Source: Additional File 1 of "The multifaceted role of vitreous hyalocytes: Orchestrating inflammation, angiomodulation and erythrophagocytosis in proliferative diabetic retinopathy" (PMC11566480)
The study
The authors ask what hyalocytes, the resident macrophages of the vitreous, do in proliferative diabetic retinopathy (PDR). They compare hyalocytes and vitreous from PDR and control patients by RNA sequencing and protein assays, culture porcine hyalocytes, and image macrophage-like cells in living eyes.

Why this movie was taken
It shows macrophage-like cells at the vitreoretinal interface in living people, filmed by adaptive optics scanning light ophthalmoscopy (AOSLO). The image is greyscale and the paper describes no label or dye for it. Panel A (left): a 32-year-old healthy control. Panel B (right): a 26-year-old PDR patient. Each panel includes two neighbouring cells that the authors call hyalocytes. Each panel has its own clock (mins:secs, lower left), running from 00:00 to 30:49 in A and 29:58 in B. The file has 30 frames, about 10 distinct, because the sequence is looped three times; a jump back to 00:00 is the loop restarting. Scale bars 20 µm.

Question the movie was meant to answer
What do the cell bodies and processes of these cells look like, and do they move or change shape over about 30 min, in a healthy eye and in an eye with PDR?

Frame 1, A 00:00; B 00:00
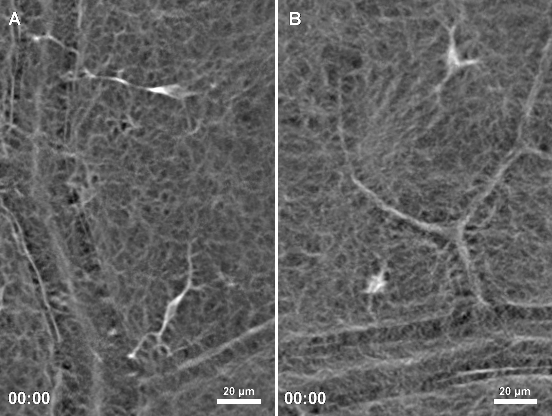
Hyalocytes are the resident macrophages of the vitreous, lying in the cortical gel against the inner limiting membrane that caps the Müller cell endfeet. In healthy eyes, macrophages here are thought to survey the interface with their processes and help keep the gel clear. In PDR, new vessels and fibrous tissue grow along this same surface, so the behaviour of its resident immune cells matters. With no label, the cells stand out by their light scattering, and their identity rests on position and shape; microglia or infiltrating macrophages could look similar.

At time zero, both control cells are slender and polarised. Each has a spindle-shaped body about 15 µm long: the upper one sends a long, beaded process sideways, while the lower one extends a process from each pole, one of which forks into fine branches with a bright tip. In the PDR eye, the upper cell is tripolar, with shorter, thicker arms, and the lower is compact, about 10 µm across, with a ragged edge and one faint trailing process. Compactness may reflect activation, but could also be a passing phase of movement. The large branching strand beside it is probably a capillary or glial or nerve-fibre structure, and offers a fixed landmark for judging motility.

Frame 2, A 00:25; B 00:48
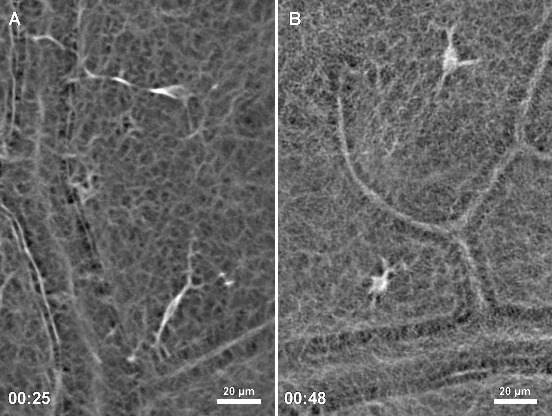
All four cell bodies hold their positions within about a minute, so any early activity is confined to their processes. The clearest change is in the compact PDR cell: its ragged upper edge now gives two distinct arms, one short and one reaching sideways about 8 µm to a faint tip, while its trailing process looks shorter. This could be actin-driven probing, but 8 µm in 48 s would be fast; brain microglia usually extend processes at a few µm per minute. The neighbouring branching strand also shows a previously faint stretch, so a small focus shift may have revealed arms that already existed. The tripolar PDR cell keeps its three arms.

In the control eye, both spindle bodies persist. The lower cell's left-hand lower branch has dimmed along its shaft, but the bright tip stays where it was, which suggests a thin link slipping out of focus more than retraction. Its short side branch beyond the upper pole is unchanged, while two spots just past it brighten, perhaps swellings on a finer extension. The PDR strand's smooth curve and junction with a wider band favour a capillary.

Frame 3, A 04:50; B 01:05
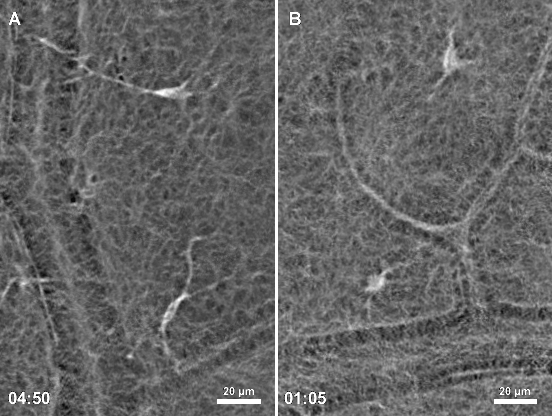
The healthy-eye cells seem to be reshaping their processes while staying put. Over nearly four and a half minutes, the lower control cell keeps its place and roughly its body length, but the thick taper at its upper pole thins to a thread, so the fork now starts almost at the body. That pole's main process gains a sideways bend of about 5 µm at its tip, its short side branch has gone and a longer, fainter one runs from the pole, and the lower end now shows one main process reaching a pale strand. The bright tip of the former left-hand lower branch has moved by less than 1 µm although its shaft is faint, so that branch may persist out of focus. Together the changes are consistent with cytoskeletal remodelling for surveillance. The upper cell's kinked process has straightened. The small three-armed structure over the leftmost vessel, present since the start, holds its place and form and may be another macrophage.

In PDR only 17 s have passed, yet the compact cell shows one faint arm that can be traced about 20 µm toward the capillary junction, and its short upper arm has faded. That is too fast for ordinary extension, strengthening the focus explanation. The tripolar cell stays in place, its sideways arm dimmer.

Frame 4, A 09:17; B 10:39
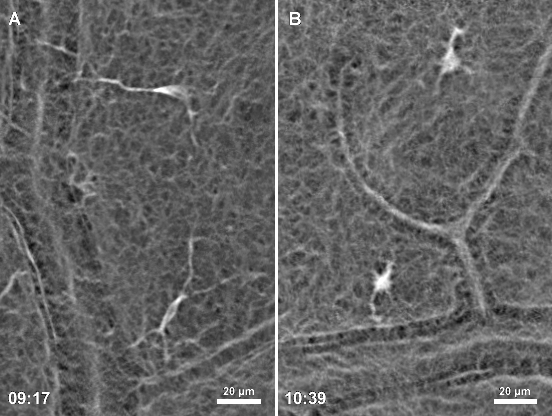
Cells in both eyes redistribute their processes while their bodies stay almost in place, which fits surveillance from a fixed post better than migration. In the control eye, the upper cell shows a thick, beaded process curving about 20 µm from its far pole. A faint thread could be seen there at the start, so this may be an existing process thickening as much as new growth. Its long process now steps along a vessel edge. The lower cell keeps its bent upper tip. Its lower end again shows a left-hand branch beside the main downward one, with the tip about 5 µm nearer the body than the earlier bright tip, suggesting partial retraction of a lasting branch.

In PDR, over nine and a half minutes, the compact cell no longer shows its long arm toward the junction. It now has a thick upper arm, fine spikes and a beaded trailing process, clearer than before, ending in a broadened foot near the wider vessel; contact is not proven. The tripolar cell's upper arm gains a bent tip, while its sideways arm is thinner and slopes from lower on the body. Sharper focus contributes, since the capillary's lower branch is also clearer. The possible macrophage over the control vessel keeps its short arms, which supports that reading without proving it.

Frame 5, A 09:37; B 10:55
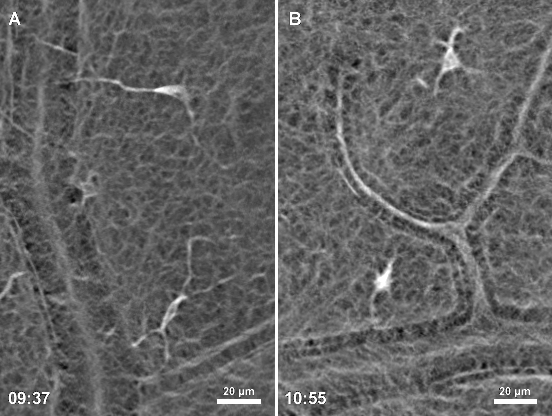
All four cells stay in place and keep their main shapes over these 16–20 s, too short for much process growth, so most differences probably reflect a slightly different focal depth. In PDR, the capillary's junction with the wider vessel is now plainly continuous and flared, with fine lines running alongside that may be vessel wall or glial sheath. This strengthens the vessel reading. The compact cell keeps its thick arm and trailing process, though its spikes and the foot near the vessel are fainter. The tripolar cell shows a small spur on its upper arm and a brightened fragment beside its lower arm, perhaps part of a process crossing the focal plane.

In the control eye, the lower cell's bent upper tip can now be followed roughly 10 µm further sideways. Growth of that length in 20 s is implausible, so the fine distal part probably already existed outside the focal plane. Its lower branches persist as a simple fork, and the upper cell's curved process remains, thick near the body and thread-like beyond.

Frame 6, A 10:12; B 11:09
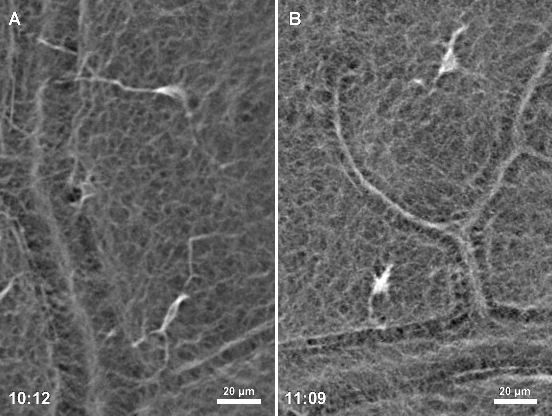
The cells in both eyes appear to be holding their established processes. These 35 s (control) and 14 s (PDR) are too short for most of the apparent change to be growth. The upper control cell's curved process keeps about the same length, with a bead part-way along and a thin distal thread, which supports a standing projection. The lower control cell keeps its bent upper process, its sideways tip still traceable for about 15 µm or more, and its lower fork, though its sideways branch near the body is fainter.

In PDR, the compact cell's trailing process is again clear down to a foot at the wider vessel's edge. Its return suggests a lasting projection toward the vessel, although overlap in depth could mimic contact. The tripolar cell keeps its body size while its side spur fades and its lower arm looks broken; the bright fragment beside that arm persists. The capillary also dims and its curve alters slightly, so focus and eye-motion distortion are likelier than retraction.

The structure over the control vessel keeps its short arms, so a macrophage remains possible.

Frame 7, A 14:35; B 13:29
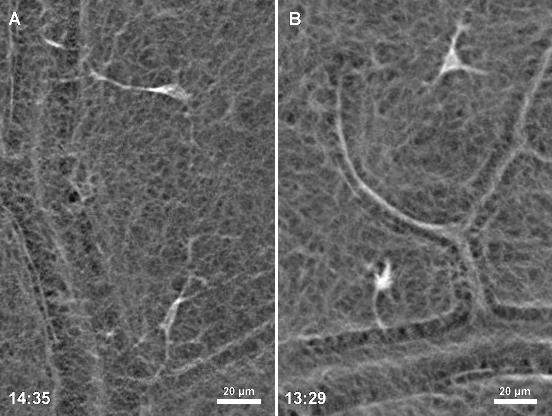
The cells in both eyes keep their bodies anchored while the finer processes change. In PDR, the compact cell appears to be rearranging its surface: over 2 min 20 s its body becomes rounder and more spiky, its main upper arm shortens slightly and turns upright, and a faint second process is seen beside the trailing one. Changes of a few micrometres are plausible for actin-driven protrusion. The trailing process, about 18 µm long, is now a smooth arc and meets the vessel edge where the foot's far end lay before. A tip that stays put while its shaft changes course suggests an anchored contact, though not proof. The tripolar cell's faint sideways arm is now a firm one about 13 µm long, and its lower arm bends toward the site of the bright fragment, so the fragment may have been part of this cell's own process.

In the control eye, 4 min 23 s allows real remodelling. The lower cell now branches close to its upper pole, and its main lower process is straighter, while the left-hand lower branch is fainter. The upper cell's curved process is dimmer and broken near the body, but its bead and distal thread lie where they did, so it has thinned or defocused more than retracted.

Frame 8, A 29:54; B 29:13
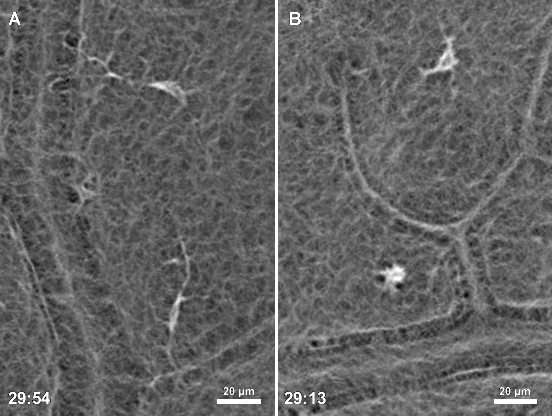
Both PDR cells have rebuilt their outlines, while the control cells keep long processes and rearrange them. Over nearly 16 minutes the compact PDR cell loses its upper arm and its roughly 18 µm trailing process, becoming a lobed, knobbly body about 6 µm nearer the capillary junction. That is about 0.4 µm/min, within the range reported for human hyalocytes (mean 0.23, maximum 2.0 µm/min; PMC11377362). The neighbouring vessel edge stays clear, so defocus alone is unlikely. Process retraction would need little more than 1 µm/min, well within actomyosin contraction. My anchored contact was therefore probably transient. Dark round gaps beside the cell, deeper than those seen earlier, could be engulfed spaces or just optical shading. The tripolar cell loses its sideways and lower arms but gains a firm arm about 9 µm long on the opposite side, so it has swapped projections without leaving its place, and its body now has a darker centre.

In the control eye, the upper cell's long process is kinked and branched near the vessel edge, its tip beyond the vessel is about 10 µm shorter, and its curved process has gone, now more likely by retraction. The lower cell's upper process has lost its sideways tip and points the other way, with a short bright rod, possibly a side arm, beside it; its left-hand lower branch has gone. The structure over the control vessel still shows short arms, keeping a macrophage plausible.

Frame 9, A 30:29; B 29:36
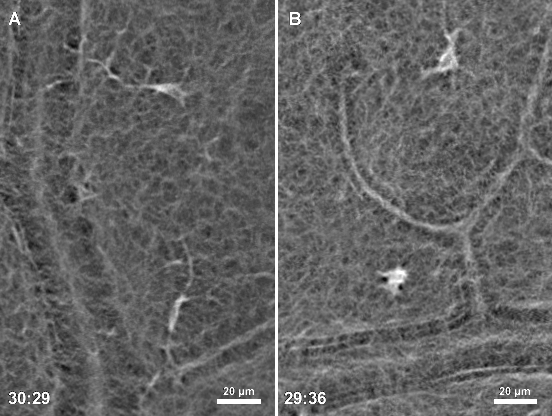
The compact PDR cell stays contracted, which supports a real withdrawal of its long processes. Over these 23 s it shows neither the upper arm nor the trailing process, only short points and a tapered lower edge. The capillary's lower branch fades toward the wider vessel, so focus has shifted, yet the cell still shows no long arms. The dark gaps on its flank and lower edge persist in the notches between short projections. Their position at the margin makes engulfed spaces less likely than optical shading or gaps between protrusions.

The tripolar cell's upper arm now ends in a clear fork while its lower arm dims, probably mostly from focus.

In the control eye, 35 s brings little remodelling. The upper cell's kinked process now joins its body without a break, showing that the bright segments near the vessel belong to one long process. The lower cell keeps its upper process, side branch and lower extension. The structure over the vessel stays put but is fainter.

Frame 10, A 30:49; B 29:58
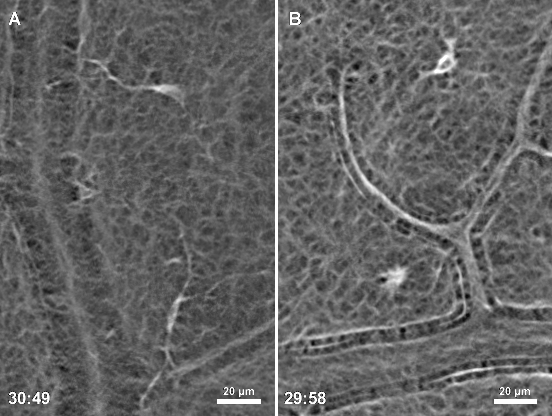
Three of the four cells end the recording close to their starting positions, and the compact PDR cell only about 8 µm from its own, so what changes over half an hour is mainly their processes. In these last 20 s, most change is focal: in PDR the vessel network sharpens into a flared junction flanked by thin parallel lines, probably vessel wall or glial sheath. The compact cell looks softer, so the focus has probably moved away from it and thin arms could be missed. Still, three successive views at differing focus show none, which favours real withdrawal. Its lower dark gap has gone while the flank gap persists, making shading likelier for the former.

The tripolar cell's bright rim around a dark centre, already visible in the last two views, is now stronger, with its upper fork and newer arm retained. This could be a weakly scattering nucleus or vacuole, or a gap between folded arms; 22 s argues against major rebuilding. A faint segment lies where its lost sideways arm used to end, so part of that arm may remain out of focus.

In the control eye, the upper cell keeps its long process. The lower cell's downward extension is clearer, and a fine line beside its body runs where its long side branch lay earlier, so it is probably that branch seen again.

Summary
Macrophage-like cells in both eyes worked from nearly fixed posts at the vitreoretinal interface, changing their processes much more than their positions. This fits local surveillance, probably by actin-driven extension and actomyosin retraction, although the movie shows neither the molecules nor the function. In the control eye, both slender cells kept long processes throughout. The upper cell's far pole carried a faint thread at 0:00, a thick curved process at 9:17–10:12 and none by 29:54, when the tip of its long process had also pulled back. The lower cell grew a bent upper tip by 4:50, lost it by 29:54 and rearranged its lower branches.

In PDR, the compact cell had an upper arm and a process trailing toward the wider vessel, seen well at 11:09 and still present at 13:29. By 29:13 it had become a knobbly body without long processes, and it stayed so to 29:58. Against the capillary junction, its body ended roughly 7–10 µm from its start, so it crept at about 0.3 µm/min. The tripolar cell stayed in place but swapped arms: by 29:13 its sideways and lower arms had gone and a new arm stood on the opposite side. Changes within seconds, including the PDR arm at 1:05, were probably mostly focal.

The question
The movie answers this partly. The control cells have spindle-shaped bodies about 15 µm long with long, thin, branching processes (0:00, 10:12, 30:49). The PDR cells are one compact, ragged cell and one tripolar cell with shorter, thicker arms (0:00). Processes change shape in both eyes, shown best by comparing 0:00 with 29:54 in control and 13:29 with 29:13 in PDR. Bodies move little; only the compact cell shifts noticeably, at a pace within that reported for human hyalocytes (mean 0.23, maximum 2.0 µm/min; PMC11377362). Two cells per eye cannot show that disease causes the difference. Changing focus, eye-motion distortion of about 2 µm and a gap of over 15 minutes near the end prevent reliable speeds for processes. Identity rests on position and shape; in mice most macrophages this close to the interface are microglia (PMC9361599).

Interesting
1. The compact PDR cell lost a process that had reached the wider vessel's edge. It could have been sensing the vessel before withdrawing. Withdrawal is fairly likely and contact uncertain, since depth overlap could mimic it. Repeated focal stacks with AOSLO angiography would test both.

2. Dark round gaps lie beside the compact cell at 29:13, and one persists at 29:58, but shallower ones also flank it at 0:48 and 10:39. They could be spaces between protrusions or, less likely, engulfed material; optical shading is a strong alternative. Imaging with different detector offsets would expose shading, and cultured hyalocytes fed labelled particles would show what uptake looks like.

3. The tripolar PDR cell exchanged its arms between 13:29 and 29:13 and showed a darker centre afterwards, while hardly moving. It may be turning its sampling to new ground, and the new arm, seen in three successive views, is unlikely to be a focus effect. Whether one arm's loss feeds the other's growth is unknown; frames every 30 s through that gap, with focal stacks, would show the order.

